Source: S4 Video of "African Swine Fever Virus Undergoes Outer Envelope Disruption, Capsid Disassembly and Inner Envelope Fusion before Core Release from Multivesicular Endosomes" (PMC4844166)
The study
The authors use inhibitors, flow cytometry, fluorescence and electron microscopy to examine how purified extracellular ASFV, a large multilayered DNA virus, is taken up and handled by cells (pig macrophages, Vero and COS-1).

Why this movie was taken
It is the live-imaging part of a correlative light-electron microscopy experiment. COS-1 cells (monkey kidney line) transiently express Rab7-GFP (green), a marker of late endosomes; not every cell is transfected. Virus particles are labelled with the lipophilic dye DiD (red). Virus was adsorbed for 30 min at 4°C; imaging is at about 30 min post-infection. Single panel, widefield time-lapse fluorescence; the grey cell relief is probably the DIC channel. The printed clock runs from 00:00 to 08:00, probably min:s. Scale bar 5 µm according to the caption. A red circle labelled 2 in the last frame marks a site apparently chosen for electron microscopy; the caption also mentions a blue arrowhead. Cells were fixed after filming.

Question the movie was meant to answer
Where are the virus particles relative to Rab7-GFP structures, and how do both behave over time?

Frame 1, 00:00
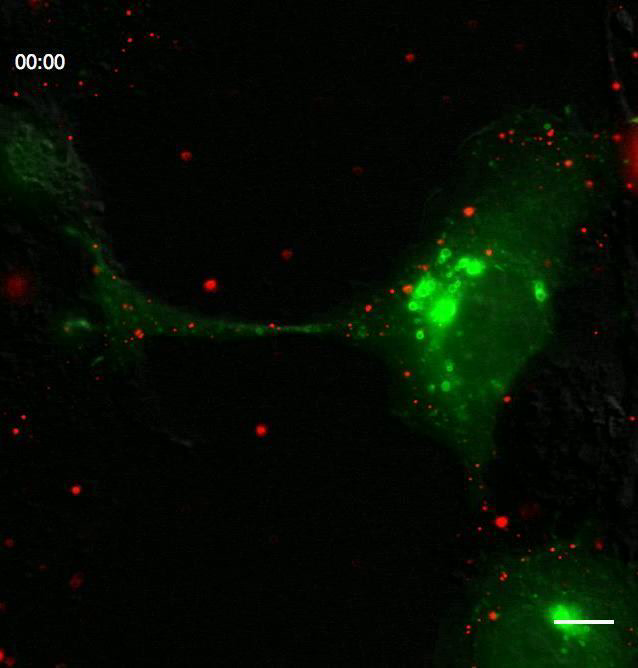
The COS-1 cell takes up cargo into endosomes that mature as they move inward. Rab7, a small GTPase, marks the late stage: in its GTP-bound form it sits on the membrane, where it recruits motor adaptors and tethers for transport and for fusion with lysosomes. ASFV particles, roughly 200 nm across with inner and outer membranes, that are endocytosed could be delivered into this acidifying pathway. The movie asks whether and where they meet it.

At the start, the central cell's late endosomes are crowded beside the nucleus, probably around the microtubule-organizing centre. Several appear as Rab7-GFP rings up to about 1 µm wide, as expected for a marker on the limiting membrane; overexpression may have enlarged some. The diffuse haze is probably cytosolic Rab7, and the neighbouring cell has a similar cluster.

Most DiD-labelled virus is still outside this cluster, along cell margins and the thin process, with some on cell-free substrate. The largest spots are probably aggregates or out-of-focus particles. A few lie against the cluster's outer edge, but none is clearly enclosed by a ring. Widefield imaging cannot separate surface-bound from internalized virus, and DiD follows lipid rather than the viral core, so shared movement with a Rab7 vesicle will be more telling than overlap.

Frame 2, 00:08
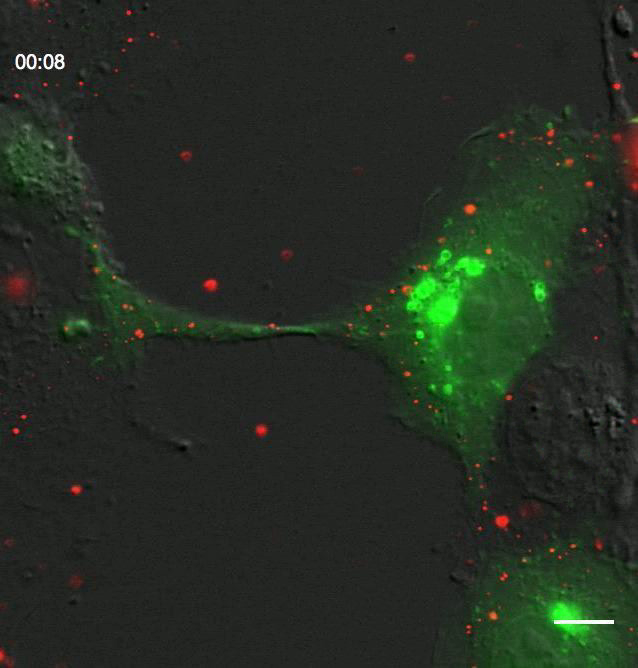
Over these eight seconds the late endosomes mostly hold their positions, and no virus is visibly delivered into them. The perinuclear cluster and the paired rings on the nucleus's far side stay put, while small Rab7-GFP vesicles below the cluster shift by only about 0.2-0.3 µm. Particles on the bare substrate do not shift with them, so stage drift is unlikely. Such short steps fit jostling in crowded cytoplasm or brief motor tugs; microtubule runs typically cover about a micrometre in a second or so.

The virus at the cluster's outer edge remains beside it, without a ring closing around it. A faint DiD spot now shows just below an isolated ring, but it could have moved or come into focus.

The cell relief, now visible, reveals a non-transfected neighbour against the central cell. It also suggests thin, unlabelled cytoplasm at the left, so some particles there that I took for substrate-bound may lie on cells.

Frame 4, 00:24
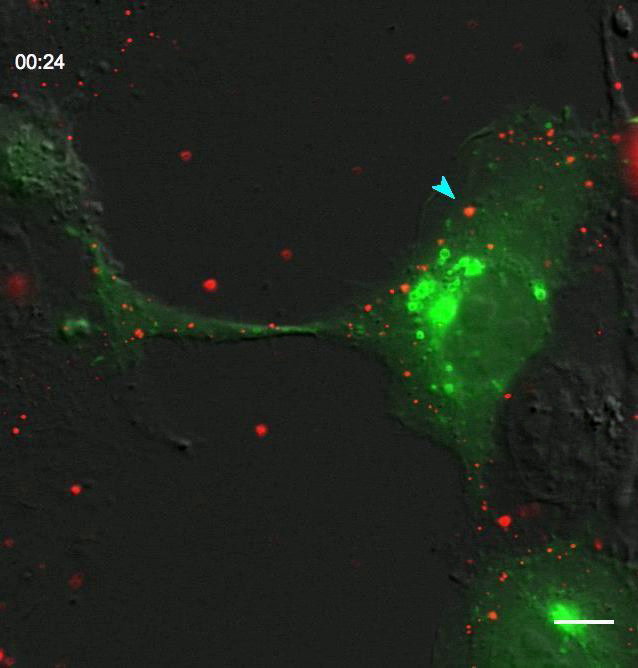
The virus the authors mark with the arrowhead sits in the cytoplasm-rich region a few micrometres outward from the cluster, and it probably carries Rab7-GFP already. No ring is resolved around it, but a compact Rab7-GFP signal peaks at its centre, above the surrounding cytosolic haze. DiD particles of similar brightness on bare substrate show little of this, so dye bleed-through is an unlikely source. The virus could lie in a small late endosome whose rim cannot be separated from it, or have one fused or pressed against it. It creeps about 0.2-0.3 µm toward the cluster in 16 s, while a smaller particle near the nucleus steps about 0.4 µm away from the cluster. Particles on bare substrate barely shift, so these opposing displacements are unlikely to be drift of the stage or the whole cell.

Such slow net movement does not look like a sustained dynein run, although 8 s sampling could miss brief back-and-forth runs; a vesicle tethered in the actin cortex would fit as well.

The perinuclear late endosomes keep their arrangement, and virus at the cluster's edge remains beside them, with no capture visible. A faint DiD spot also lies within the Rab7-GFP signal at the main cluster's lower edge, so some virus may already be among the late endosomes.

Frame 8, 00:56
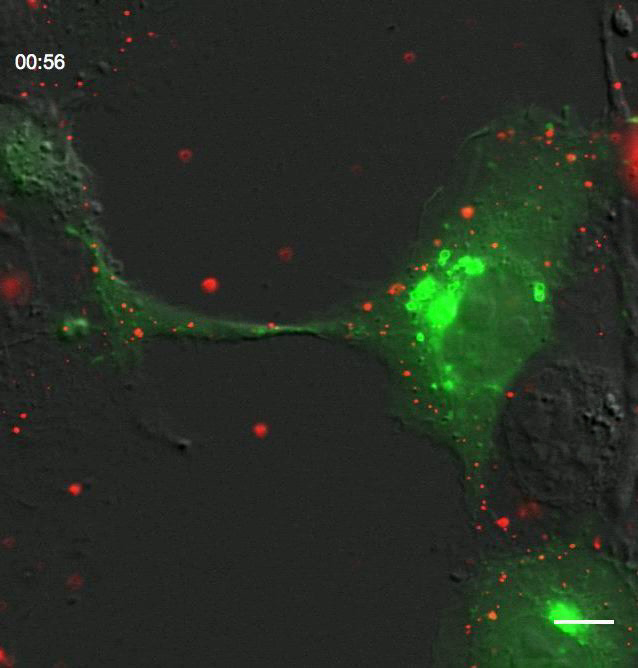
Late endosomes are rearranging against each other rather than receiving virus. On the nucleus's far side, two overlapping Rab7-GFP vesicles slide apart into a figure of eight within about 16 s and stay in contact without merging. The isolated ring above the cluster likewise ends with a smaller ring against it. In other work, Rab7 recruits the HOPS tethering complex before fusion, so these could be tethered pairs, but a bud, or rotation of a pair that had been stacked in depth, would look the same.

The virus at the cluster's outer edge does not stay put, as it seemed to before. It creeps outward about 0.6 µm over 32 s, closing on a smaller DiD spot until the two form one elongated patch. They may be converging in one early compartment or clustering on the surface; partial overlap in depth is also possible.

The marked virus barely moves and has no ring, and the smaller particle near the nucleus wanders outward with a slight reversal, so no inward transport is evident yet.

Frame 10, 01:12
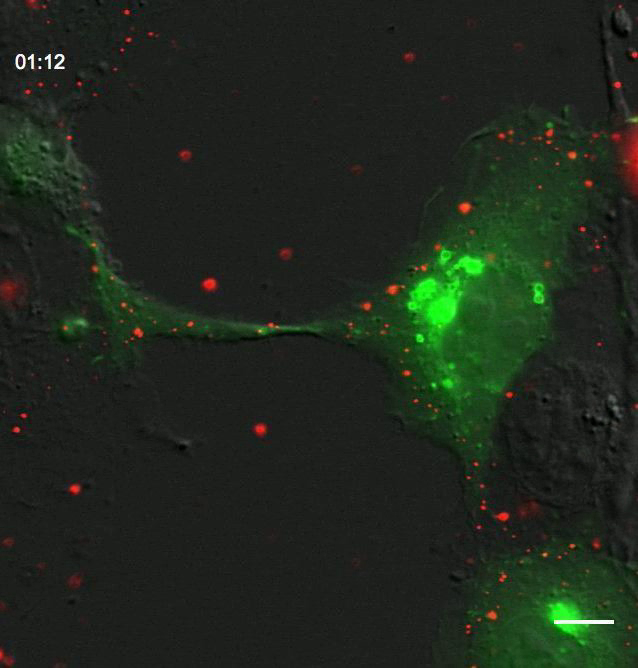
The smaller virus particle near the nucleus reverses its outward wandering and makes the first clear inward move, about 1 µm in 16 s, mostly in the last eight. It ends close to the cluster lobe at the nuclear edge, without a Rab7-GFP ring. Reversal followed by a faster step is what a vesicle pulled by opposing motors would do, with dynein briefly winning, so the particle is probably already in an endosome. It also blurs and dims, so it has probably changed depth. Focus shifted slightly elsewhere too, so a second particle coming into view is possible.

Transport is not uniformly inward. The larger particle above the cluster and the virus patch at the cluster's outer edge each shift about 0.3-0.4 µm outward. The patch now has a small spot on its cluster-facing side, so its particles have probably not merged.

The paired late endosomes across the nucleus remain in contact as two distinct rings, which favours tethering over a passing overlap but does not show fusion.

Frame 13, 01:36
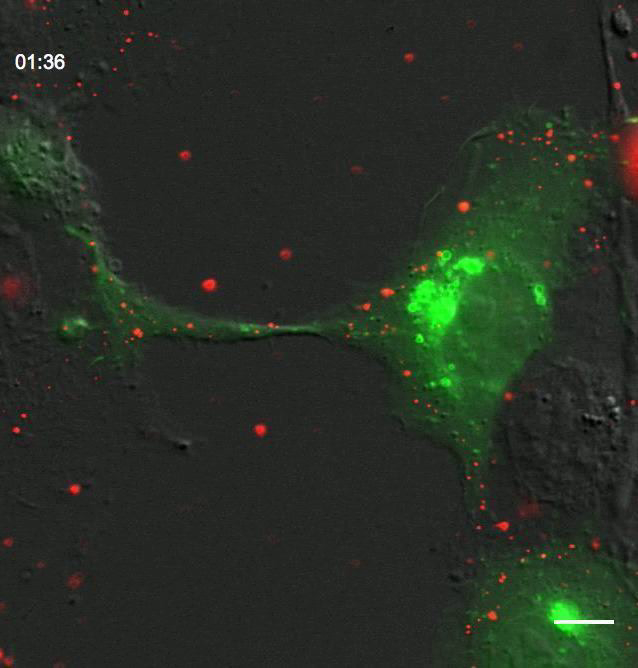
A virus-containing spot comes up to a late endosome for the first time, though it is not seen to enter. The small DiD spot beside the isolated Rab7-GFP ring shifts about 0.6 µm while the ring hardly moves, and ends against its outer rim. Contact between an early compartment and a late endosome would look like this, but so would passing at another depth; staying together would favour contact.

The particle that ran inward has stopped near the nuclear lobe, still without a ring, as if its motors had stalled or it were tethered.

The patch at the cluster's outer edge creeps outward another 0.4 µm, steadily. That is far slower than a kinesin run, and its direction is opposite to typical retrograde actin flow, so it may be carried with membrane or cortex. The large spot beside the lower process instead jumps about 0.8 µm within the last eight seconds, perhaps a loosely attached aggregate.

The paired late endosomes tilt but remain two rings, so no fusion is visible.

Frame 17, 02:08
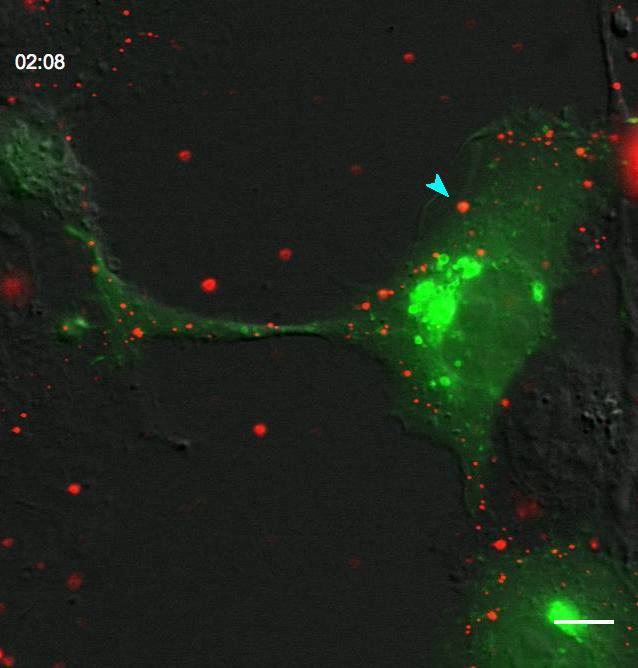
The virus particle that had stopped near the nuclear lobe was only pausing. It moves about 1.3 µm along the nuclear edge in 24 s, fastest at the end, to the rim of the Rab7-GFP lobe, then backs off about 0.5 µm. Approach and retreat without retention fit an endosome shuttled by opposing motors that has not docked, and no ring surrounds it. It also sharpens, so some depth change is likely.

The virus spot beside the isolated late endosome stays next to it, but the ring shifts about 0.4 µm toward the cluster while the spot follows a different path. This allows transient contact but gives little support for a shared compartment.

Elsewhere, a particle near the upper margin creeps about 0.9 µm outward, and the outer-edge patch slows. The marked virus stays put, without a ring. The paired late endosomes look more compact, which could be overlap in depth or early fusion; their outline does not settle it.

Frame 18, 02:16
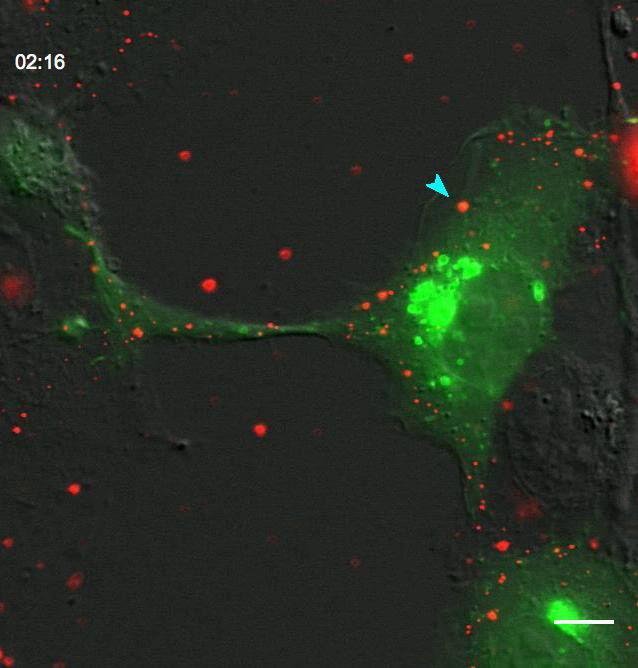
The virus particle that had reached the rim of the nuclear Rab7-GFP lobe keeps retreating, so that approach did not end in capture. It moves another 0.7 µm or so outward in eight seconds, away from the late endosomes and without a ring, undoing a good part of its inward run. This strengthens the reading of a carrier shuttled by opposing motors, probably an endosome not yet competent to dock with a Rab7 compartment, and makes a lasting tether at the lobe unlikely.

Most other virus holds its position: the marked particle has no ring, and the spot beside the isolated late endosome remains next to it. The paired late endosomes still show a separate lower ring, so the compaction at 02:08 was not clear fusion.

A thin Rab7-GFP line becomes clearer below the cluster, along the nucleus. It could be a membrane tubule or the nuclear edge, but focus has shifted slightly, so its formation cannot be inferred.

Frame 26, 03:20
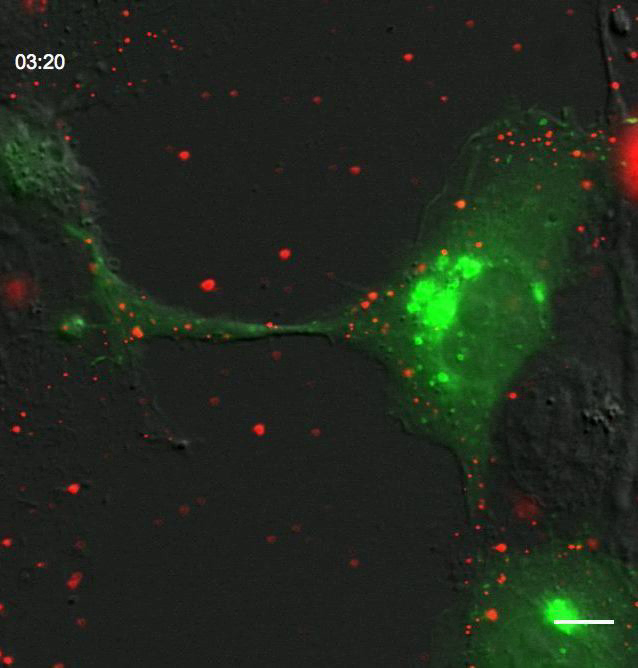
A small Rab7-GFP vesicle now meets virus near the root of the thin process, the first clear overlap of a mobile late endosome with a DiD spot. At 03:04 the two coincide at a small spot on the inner side of the outer-edge patch; by 03:12-03:20 the vesicle sits about 0.3 µm to one side, so this looks like contact rather than settled enclosure.

The virus spot above the cluster makes intermittent contact with the isolated late endosome. It lifts off the Rab7-GFP rim at 02:32-02:40, leaving a narrow gap, then returns at 02:48 against the outer face, about 0.8 µm from where it began, while the ring hardly moves. Repeated return could mean a weak tether, but the spot stays outside, so delivery is not shown.

The shuttling particle at the nuclear lobe returns toward its rim, changes course and backs off again, still uncaptured. The outer-edge patch moves about 0.8 µm outward, then stops beside another DiD spot. The marked virus moves about 0.3 µm toward the cluster, then back past its start by about the same distance.

The paired late endosomes keep two lumens until at least 02:56, then blur into one streak as substrate-bound virus sharpens. Focus has therefore dropped toward the substrate, and fusion cannot be inferred.

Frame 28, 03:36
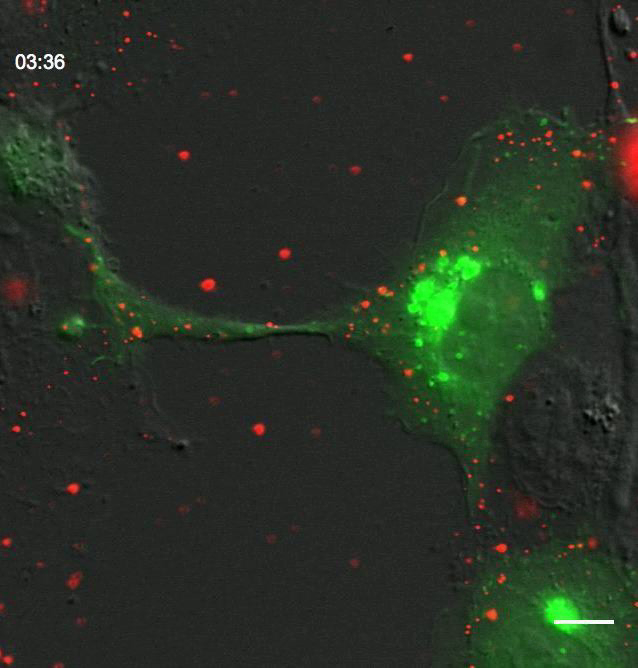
Virus carriers at both edges of the cluster now move back toward the late endosomes, without visible enclosure. The outer-edge patch, which had mostly crept outward, holds still for eight seconds and then jumps about 0.9 µm inward, leaving its neighbouring DiD spot behind and ending against a smaller one. The small Rab7-GFP vesicle that had overlapped this smaller spot now lies in the notch between it and the arriving patch. The late endosome may thus be touching two virus carriers at once, though overlap in depth would look the same. My reading at 03:20 that the patch was clustering with its other neighbour now looks wrong; that contact was transient. A pause followed by a directed step fits motor engagement on an endosome better than steady cortical drift, although a mobile surface aggregate remains possible.

The shuttling particle moves about 1.1 µm away along the nuclear edge, then returns about 1.5 µm to just outside the nuclear lobe, without a ring. Such repeated reversals support opposing motors without stable docking.

The spot on the isolated late endosome keeps its place on the outer rim, so their renewed contact persists without visible entry. The paired late endosomes now look like one compact oval, but focus has shifted again, so fusion remains unproven.

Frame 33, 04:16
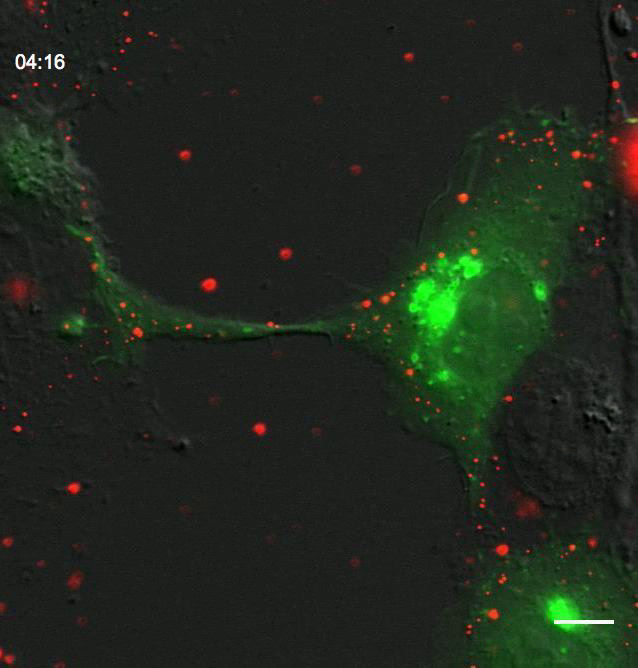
The late endosomes become the more mobile partner: a small Rab7-GFP ring that had sat below the cluster travels about 1.3 µm outward. After 16 s nearly still it moves steadily, roughly halving its distance to a virus particle near the cell's outer flank, with about 1.2 µm left. In other cells Rab7 can recruit kinesin through FYCO1 as well as dynein through RILP (PMC6331085), so outward movement is plausible, but nothing yet shows it is directed at virus.

The shuttling virus particle now reaches the nuclear lobe. It runs on another 1.3 µm or so to the lobe's rim, overlaps its edge at about 03:44-03:52, then backs off about 1.2 µm by 04:16, so even this contact does not hold it. A fainter DiD spot about 1.7 µm away sharpens briefly, but it has stayed in place throughout, so the reversals probably belong to one particle.

The outer-edge patch slides about 0.8 µm, mostly along the cluster's edge. The small Rab7-GFP vesicle overlaps it at 03:44, then can no longer be told apart, so its fate is unknown.

The paired late endosomes again show two distinct lumens from 03:52 to 04:08, so their compact look at 03:36 was defocus, not fusion. The spot on the isolated late endosome keeps its place on the outer rim, still outside.

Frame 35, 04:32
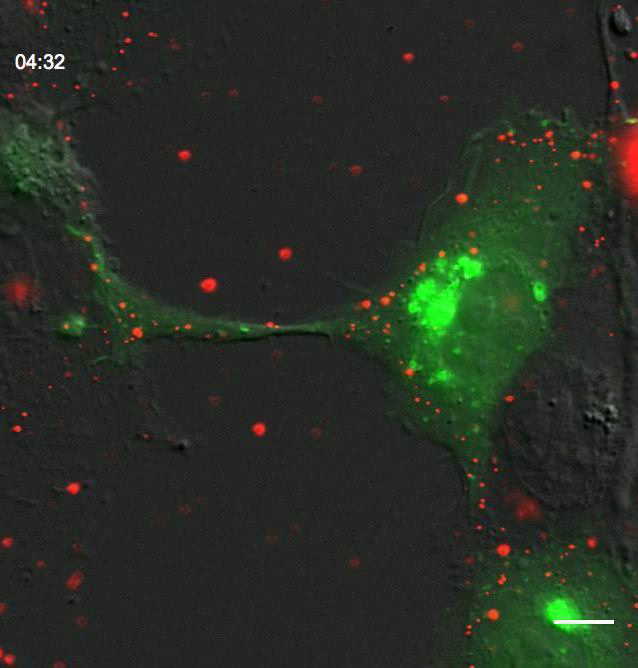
A late endosome has now brought itself up to a virus particle, the clearest approach so far. The small Rab7-GFP ring that left the cluster covers about another 0.6 µm toward the particle near the cell's outer flank, mostly in the first eight seconds, then slows as it reaches it. The virus hardly moves, so their centres end about 0.65 µm apart with the ring's rim against the particle. Slowing at contact would fit tethering, perhaps preceding fusion with a virus-carrying endosome, but the ring could simply have ended a motor run there, or the two could lie at different depths. The ring's lumen is visible and holds no DiD, so entry is not shown. A fainter DiD spot also shows beside the ring.

Elsewhere, virus at the nuclear lobe and on the isolated late endosome stays in place, and the paired late endosomes across the nucleus remain together without clear fusion. Whether the new pair moves together will be the better test of attachment.

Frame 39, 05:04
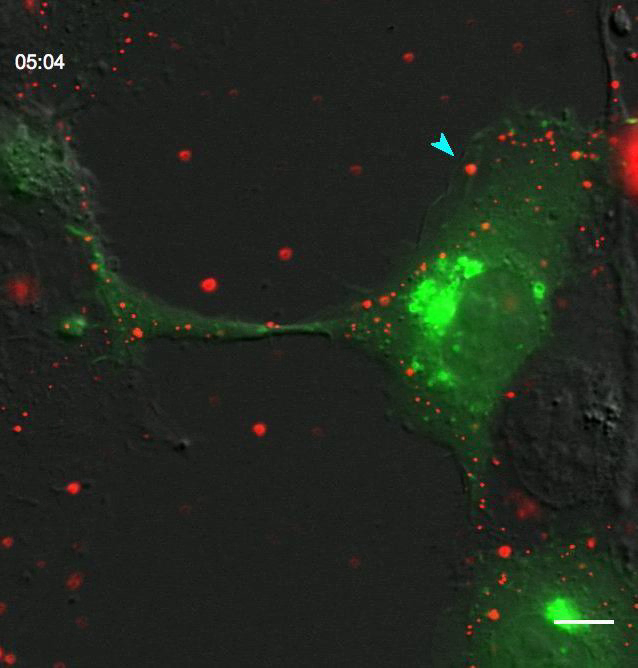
Virus carriers now travel away from the late endosome cluster, and one of them probably carries Rab7 itself. The particle the arrowhead points out runs about 2.8 µm toward the cell's upper end, nearly all between 04:40 and 04:56, with pauses on either side. No ring is resolved around it, but its compact Rab7-GFP signal, above the local haze, travels with it. The cell margin does not advance, and retrograde actin flow would normally carry a surface particle inward, so an endosome pulled along microtubules by kinesin fits best. A late endosome could make such a run, since Rab7 can recruit kinesin through FYCO1 in other cells (PMC6331085). Its average of roughly 0.17 µm/s is slow for a continuous run, suggesting interrupted or opposed motors.

The brighter particle at the nuclear lobe also leaves, moving about 2.5 µm outward past the fainter one, which stays put. They are clearly separate, and the lobe did not retain this particle.

The small late endosome by the outer flank overlaps its virus most around 04:40–04:48, then shifts back toward the cell interior while the virus stays in place. This weakens the tethering reading; transient contact is more likely, with no delivery seen. The spot on the isolated late endosome still keeps its place.

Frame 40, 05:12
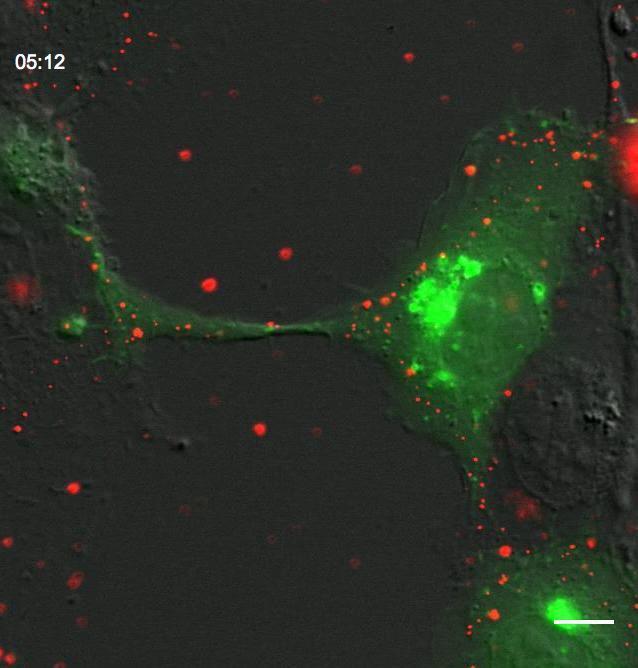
The virus carriers' outward excursion is winding down rather than turning into a return to the cluster. The marked particle stays within about 0.2 µm of its stopping place near the cell's upper side, so its run has ended in a pause, probably because its motors stalled or detached, or the carrier became held in the peripheral cortex. Its compact Rab7-GFP signal stays with it, though no ring is resolved. The particle that left the nuclear lobe continues about 0.4 µm outward while its fainter neighbour holds still. That step is too small to tell a brief motor pull from wandering, but it shows no return toward the late endosomes, and no ring surrounds it.

At the outer flank, the small late endosome has not retreated further. It stays against the virus with slight overlap, so contact may be intermittent, though no enclosure is visible. The spot on the isolated late endosome's rim also holds its place. The paired late endosomes keep an open upper lumen while the lower one is out of focus, so they give no sign of fusion.

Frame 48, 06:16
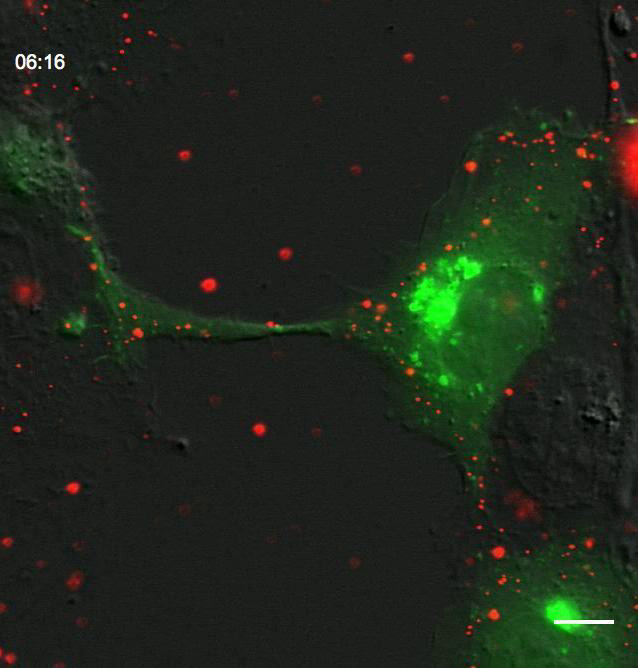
The late endosomes and virus carriers that had been in contact now come apart, so neither encounter has led to visible delivery. The small late endosome at the outer flank withdraws toward the cluster while its virus stays in place. They still touch at 05:20, its rim is clear of the particle by about 05:28, and it ends roughly 1.2 µm away. This fits dynein pulling a vesicle that was, at most, weakly tethered to its partner.

Above the cluster, the virus takes the active part. The spot I had followed on the isolated late endosome holds its place until about 05:20, then creeps about 1.1 µm outward, leaving a clear gap from the Rab7-GFP membrane. The renewed contact that began at 02:48 was therefore prolonged but reversible. The virus leaves without a Rab7-GFP ring, so it was probably never in that compartment.

Small late endosomes near the lower process appear closer to the nucleus from 05:44, possibly by retrograde transport, but individual identities are uncertain. The paired late endosomes keep a lumen until at least 05:52; their later compaction does not establish fusion.

